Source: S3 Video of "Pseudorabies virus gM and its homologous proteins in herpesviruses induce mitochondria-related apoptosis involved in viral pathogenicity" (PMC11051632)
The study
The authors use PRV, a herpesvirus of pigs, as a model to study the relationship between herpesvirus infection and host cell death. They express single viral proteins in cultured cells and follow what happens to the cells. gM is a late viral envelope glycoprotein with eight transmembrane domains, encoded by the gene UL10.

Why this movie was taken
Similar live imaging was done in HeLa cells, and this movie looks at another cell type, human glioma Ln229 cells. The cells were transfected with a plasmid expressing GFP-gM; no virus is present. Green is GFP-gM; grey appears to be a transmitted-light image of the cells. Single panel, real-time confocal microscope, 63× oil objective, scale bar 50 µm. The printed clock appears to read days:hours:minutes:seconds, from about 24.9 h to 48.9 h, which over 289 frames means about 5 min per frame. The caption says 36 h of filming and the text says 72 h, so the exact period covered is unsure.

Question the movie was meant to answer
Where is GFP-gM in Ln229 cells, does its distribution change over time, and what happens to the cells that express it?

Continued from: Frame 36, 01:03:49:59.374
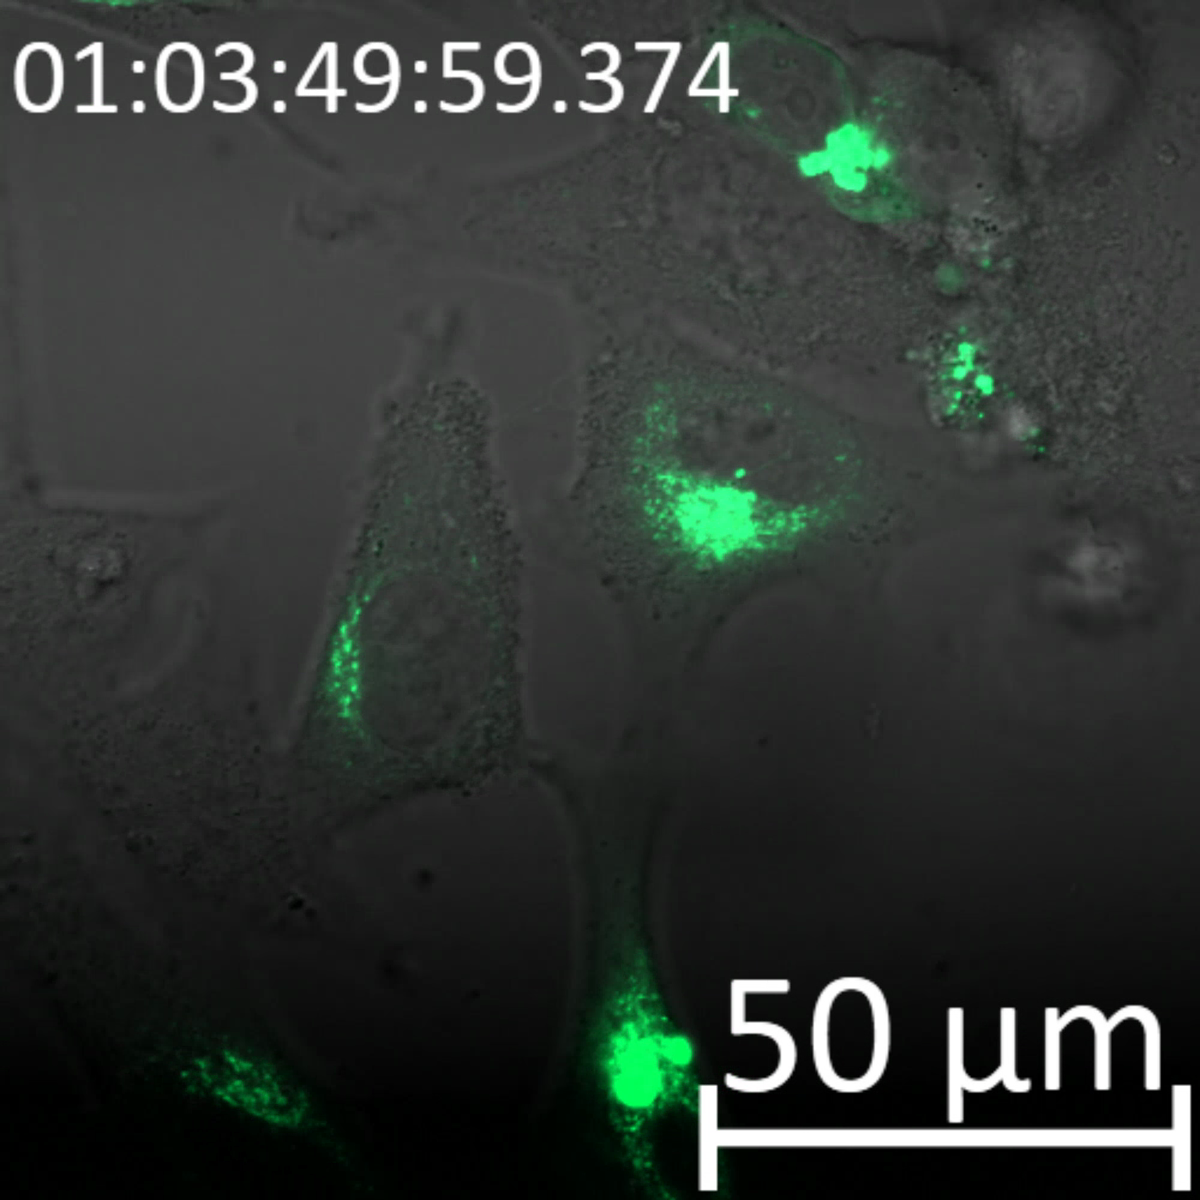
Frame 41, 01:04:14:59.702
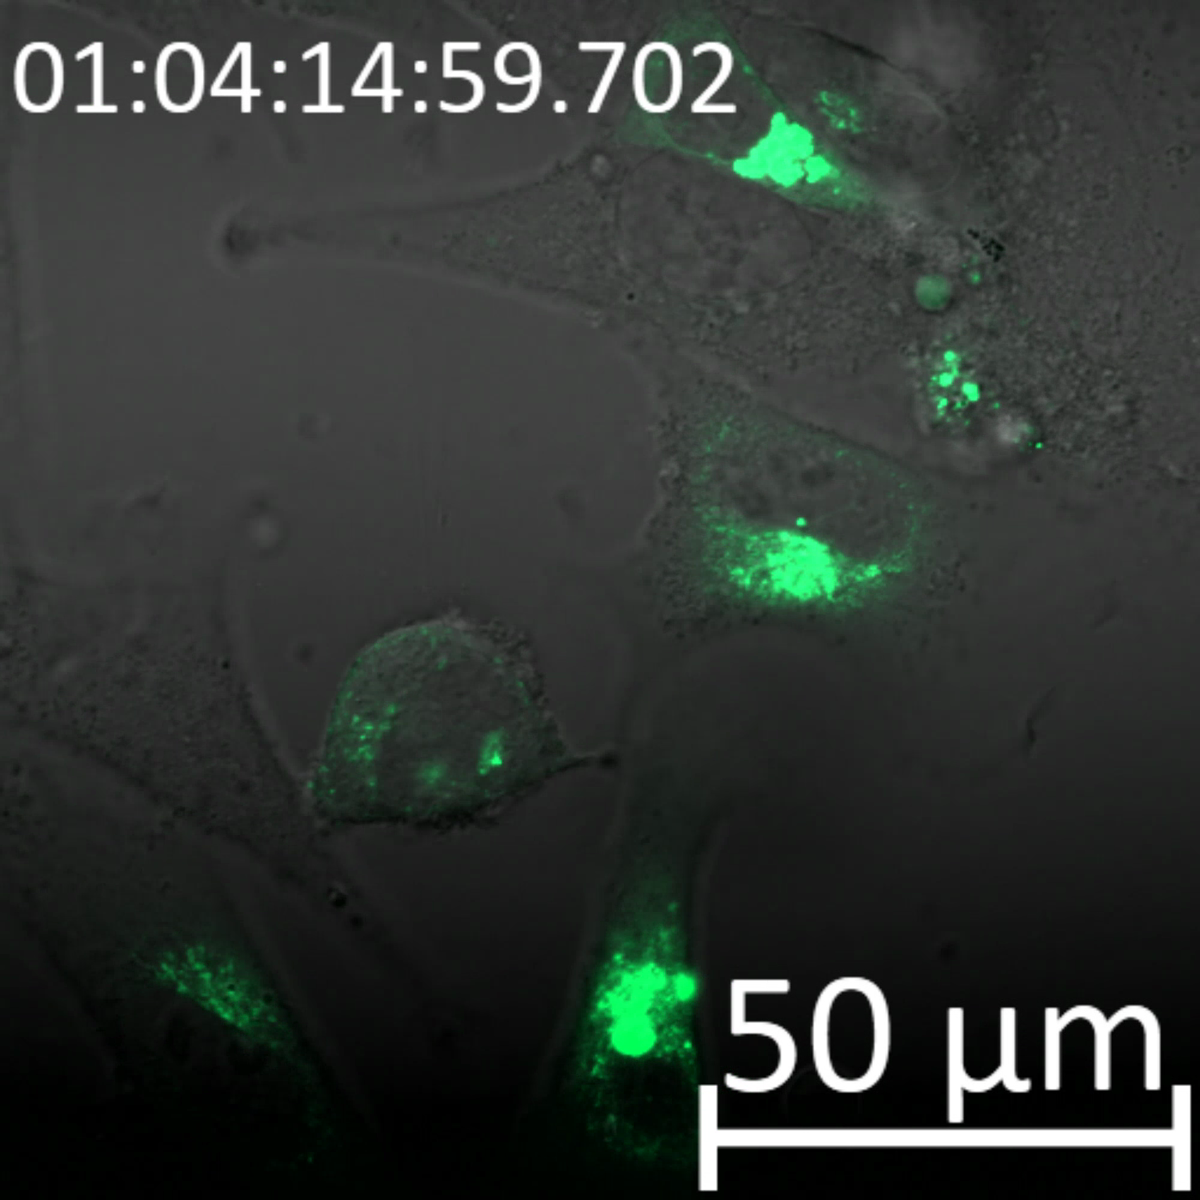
The spindle-shaped weak expresser appears to enter mitosis, and GFP-gM shows its Golgi-like membranes coming apart. Its compact strip beside the nucleus loosens first, then a second patch appears at the opposite side of the nucleus. Within the last five minutes the cell pulls in its long process and rounds up, leaving a thin retraction fibre, while the nuclear outline becomes indistinct and the signal scatters. Golgi fragments following separating centrosomes, then nuclear envelope breakdown, would give this order. Early death could also round a cell, but its outline is not blebbing; a division would decide.

Beside the upper strong expresser, the broader profile's faint puncta gather into a small granular cluster. Golgi reassembly after division would explain this, so mitosis of the earlier rounded cell gains some support.

The central expresser crawls about 10 µm with its cluster still granular, and the strong expressers keep their large bodies. The gM-bearing clump stays in place, so it is attached or perhaps engulfed.

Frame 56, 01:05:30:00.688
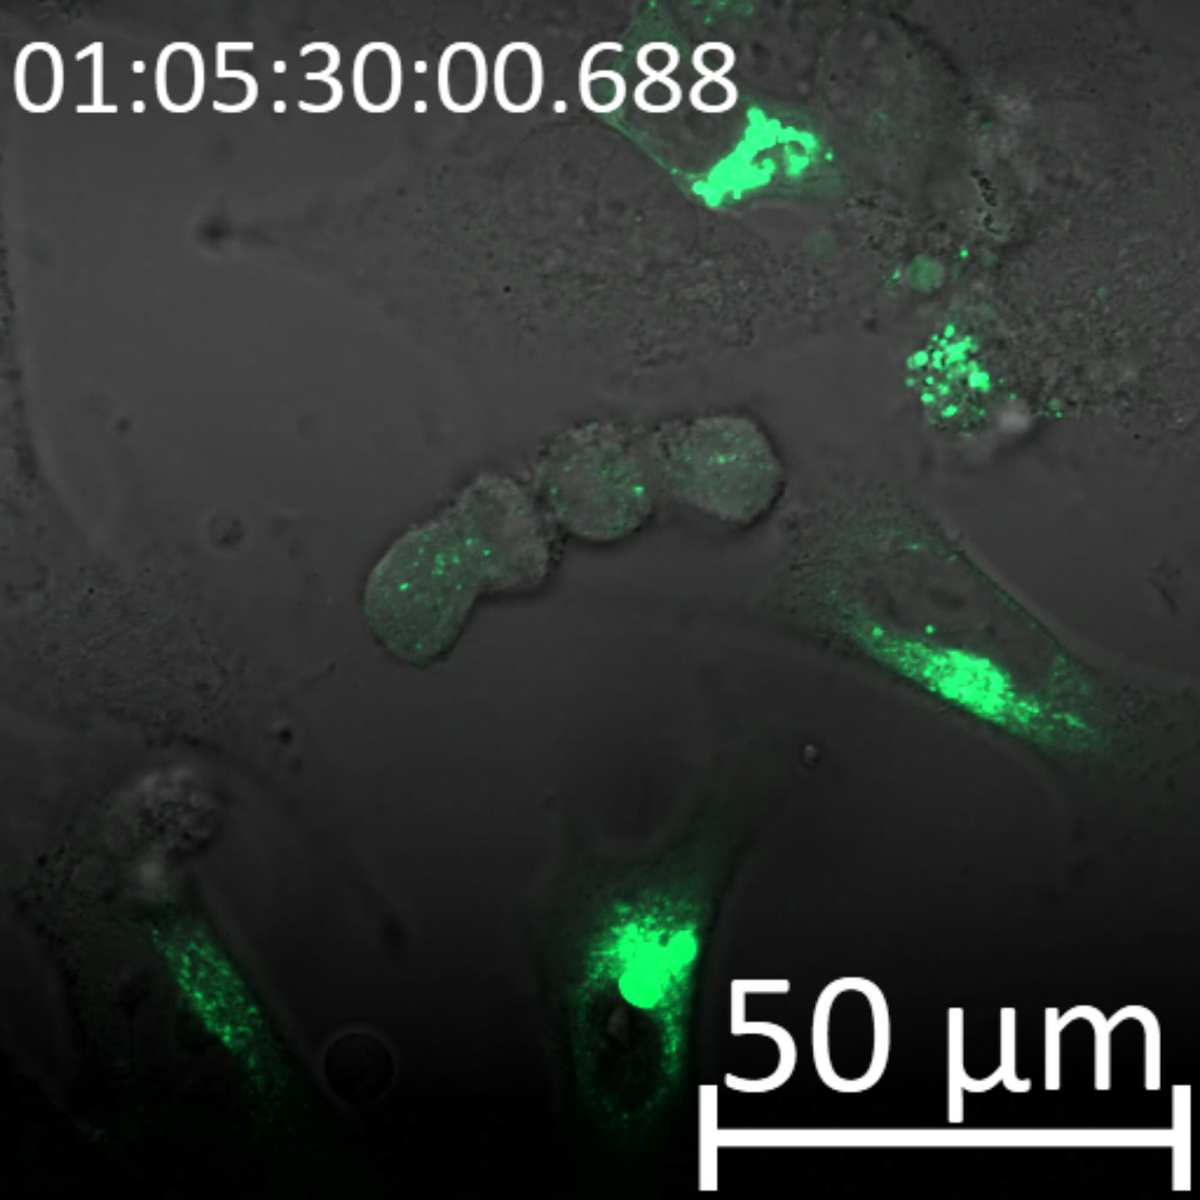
The spindle-shaped weak expresser was in mitosis, and it now divides. It rounds fully within ten minutes and stays round for about 55 more, while GFP-gM falls from several clumps to a few puncta in diffuse haze, as expected of mitotic Golgi dispersal. At 5:20 it cleaves into two rounded bodies. Over the next ten minutes both halves bulge, giving a chain of about four lobes, most with puncta. In other cells the actomyosin cortex is cleared from the poles as anaphase proceeds (PMC8490981), so weakened cortex bulging during two-way cytokinesis is the likeliest reading. Multipolar cleavage or apoptotic fragmentation could look similar at this moment, and re-spreading would argue against death.

The central expresser crawls about 20 µm away, its cluster stretching along one side of the nucleus but staying granular. In the lower expresser, the large body persists and GFP-gM rims the nucleus; its smaller body presses against the mass and separates again, so contact need not mean fusion. The upper expresser's mass lengthens into a beaded band. The attached clump gains more gM puncta, their source unseen.

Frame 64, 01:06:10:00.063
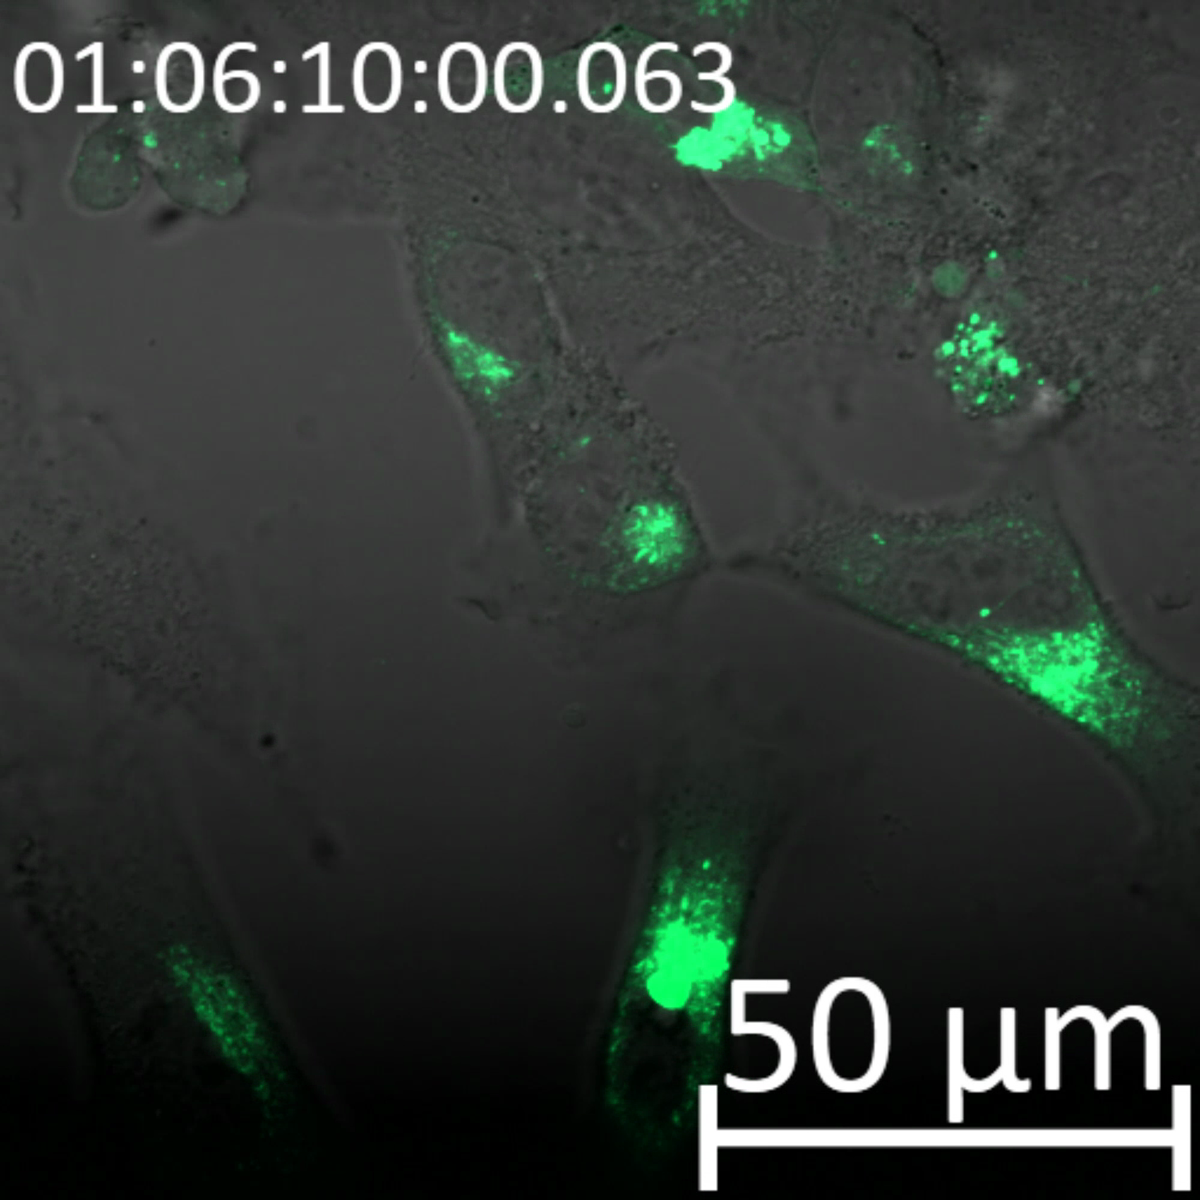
The weak expresser completes a two-way division, and its daughters rebuild their Golgi-like membranes. The four lobes are drawn in within five minutes, leaving two rounded cells, so they were transient bulges during cytokinesis. GFP-gM puncta gather into a small patch in each daughter by 5:50, and by 6:10 both cells have flattened, with a visible nucleus and a compact granular cluster beside it. Golgi fragments drawn along microtubules toward each daughter's centrosome would explain this recovery, with inherited gM probably supplying much of the signal. Compact Golgi is also the usual form in new G1 cells elsewhere (PMC7290758). Re-spreading argues against death, so gM at this level permits division.

A rounded cell with several gM-bearing lobes enters view nearby at 6:05 and looks like a rounded pair five minutes later. It may be another division, but no furrowing is seen and apoptotic blebbing remains possible. A sphere of diffuse GFP about 7 µm across also drifts past, probably a fragment of a dead expresser.

The central expresser's cluster shifts toward one end of its nucleus, still granular, while its opposite tip reaches the lower daughter. The lower expresser keeps its large bodies, but separate puncta extend into its process, so part of its gM remains in small, probably mobile vesicles.

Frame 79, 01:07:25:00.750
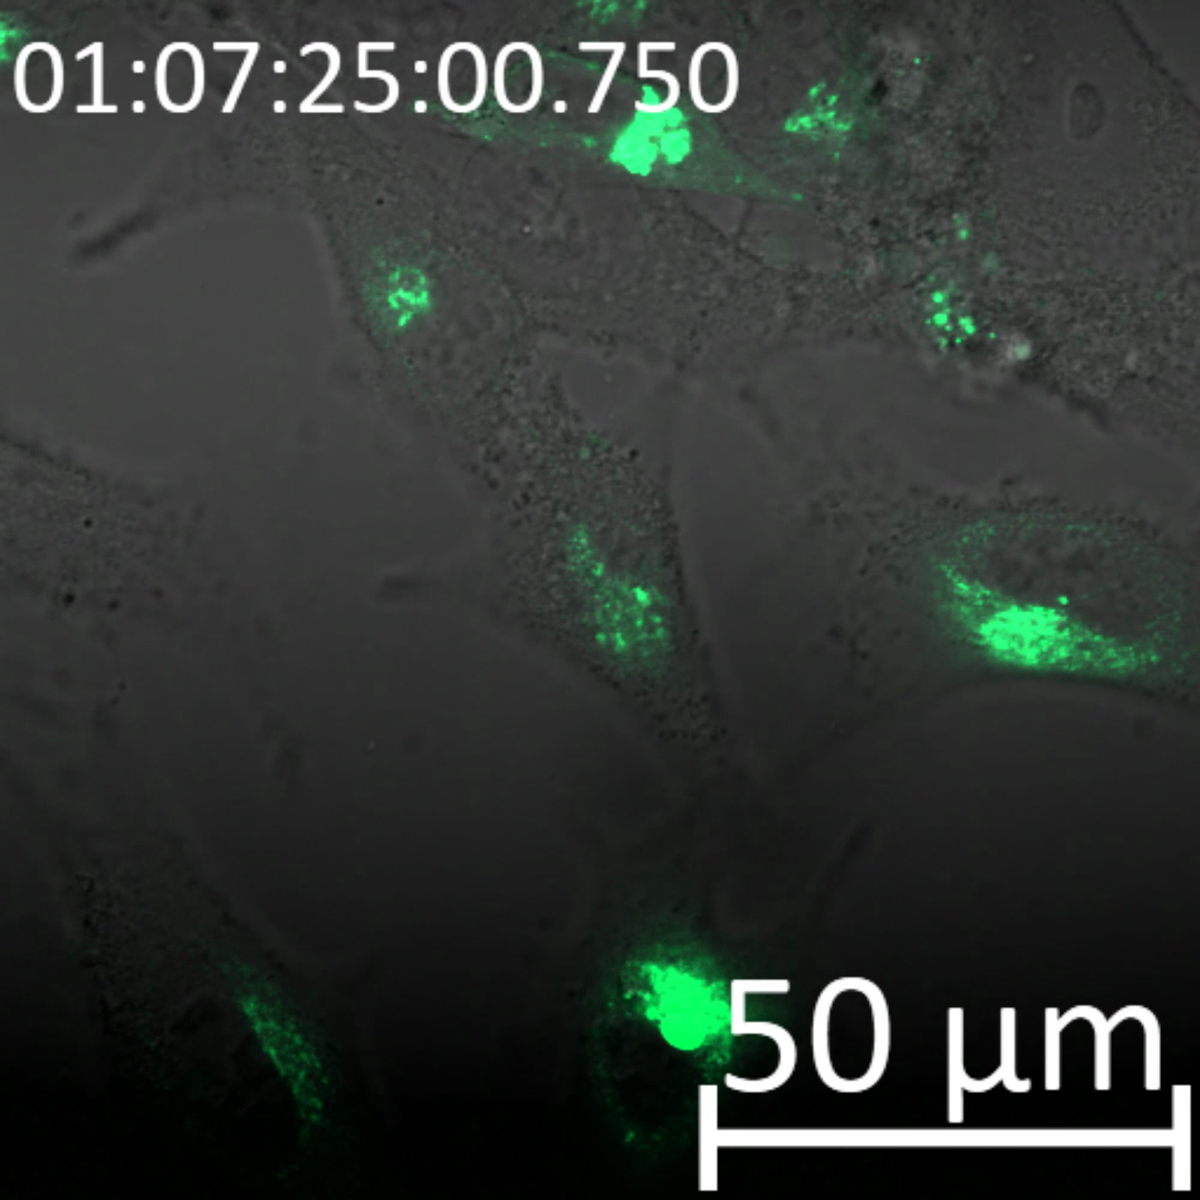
The weak expresser's daughters have returned to interphase and crawl apart, which confirms that a cell carrying a low GFP-gM load can divide and resume migration. Their clusters go from about 26 to 40 µm apart. The lower daughter's cluster loosens into an elongated granular patch after 7:00, without rounding or blebbing, so Golgi or endosomal reshaping during migration is likelier than another mitosis.

The strong expressers continue to consolidate gM. The upper cell's beaded band shortens into a compact, lobed mass. In the lower cell, puncta leave the narrowing process and concentrate around the large body as the cell draws back, perhaps by transport along microtubules toward the cell centre. The central expresser lets go of the lower daughter and later reverses direction, its cluster tightening but still granular.

The attached clump loses most of its gM bodies. Engulfment and lysosomal degradation could explain this, as could dispersal or defocus. The rounded pair disappears from view, its fate unknown. No expresser visibly ruptures.

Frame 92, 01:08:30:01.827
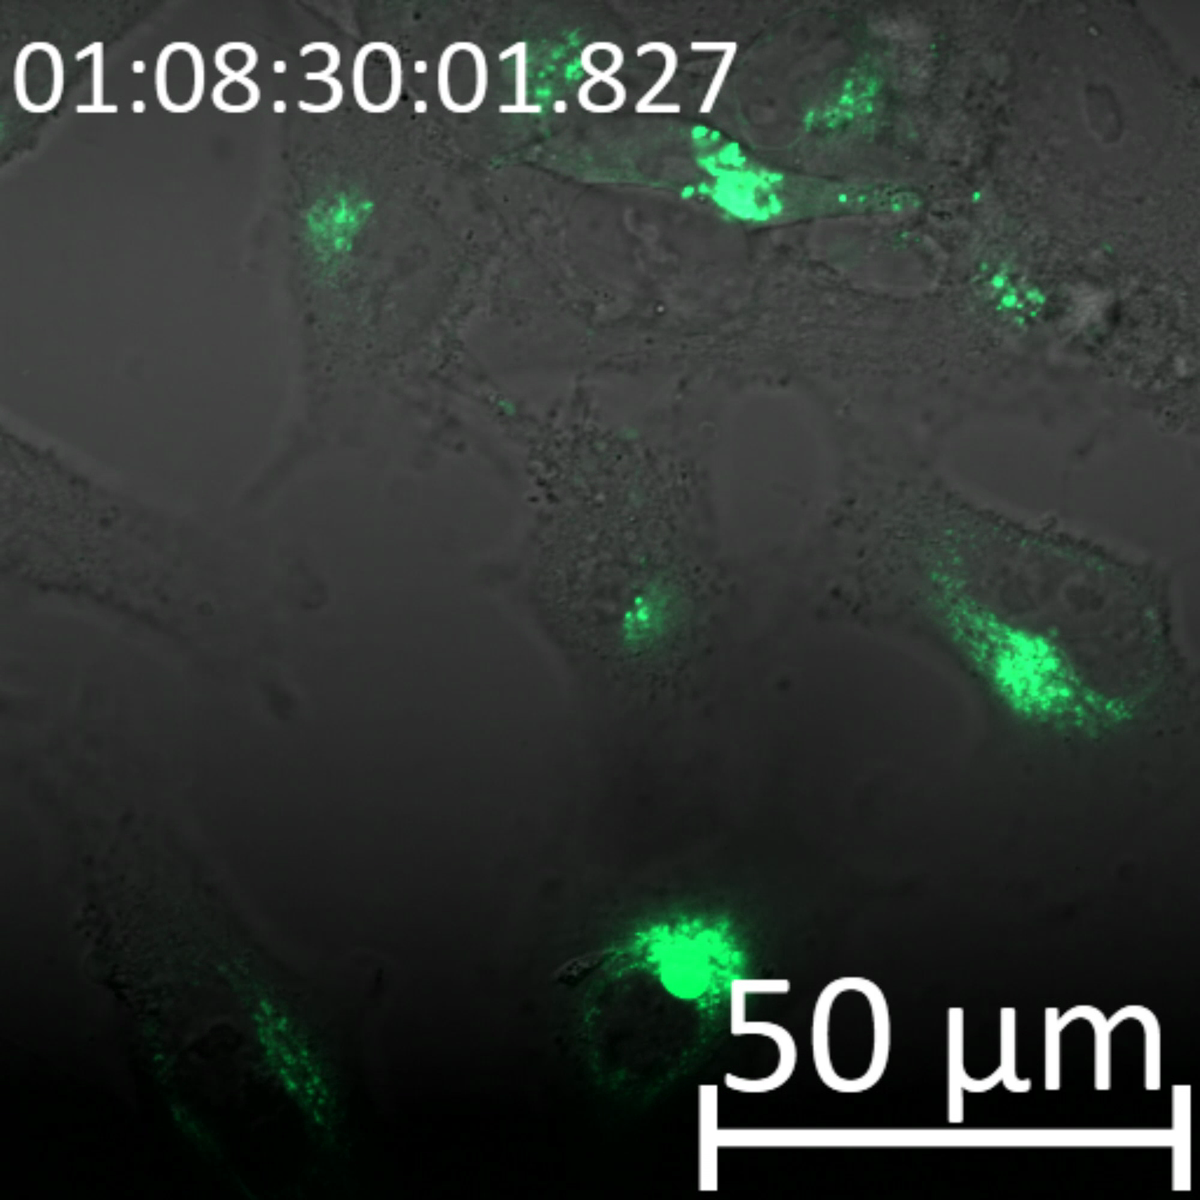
Consolidation of GFP-gM turns out to be partly reversible. In the upper strong expresser, which crawls about 10 µm and pulls into a spindle, the compact lobed mass opens after 8:00 into a chain of rounded bodies, with puncta strung along the leading process. So at least some bodies were probably clustered, separate compartments carried on microtubules rather than one fused mass. The lower expresser keeps its smooth body amid a halo of puncta, and gM still rims its nucleus; the smaller body repeatedly appears beside the mass.

The daughters move to about 50 µm apart. The lower one's granular patch shrinks to a few puncta in haze while the cell stays spread; dispersal of the compartments, turnover or defocus could each explain this. Its sister's cluster fades, then re-gathers.

The lower-left weak expresser gains a second gM strip across its nucleus while staying flat. In RPE1 cells the Golgi extends along the nuclear envelope during S phase and nearly encircles the nucleus in G2 (PMC7290758), so this cell may be moving toward division, though nothing shows mitosis yet. The clump's remaining bodies shift about 6 µm together, consistent with engulfment. No expresser visibly dies.

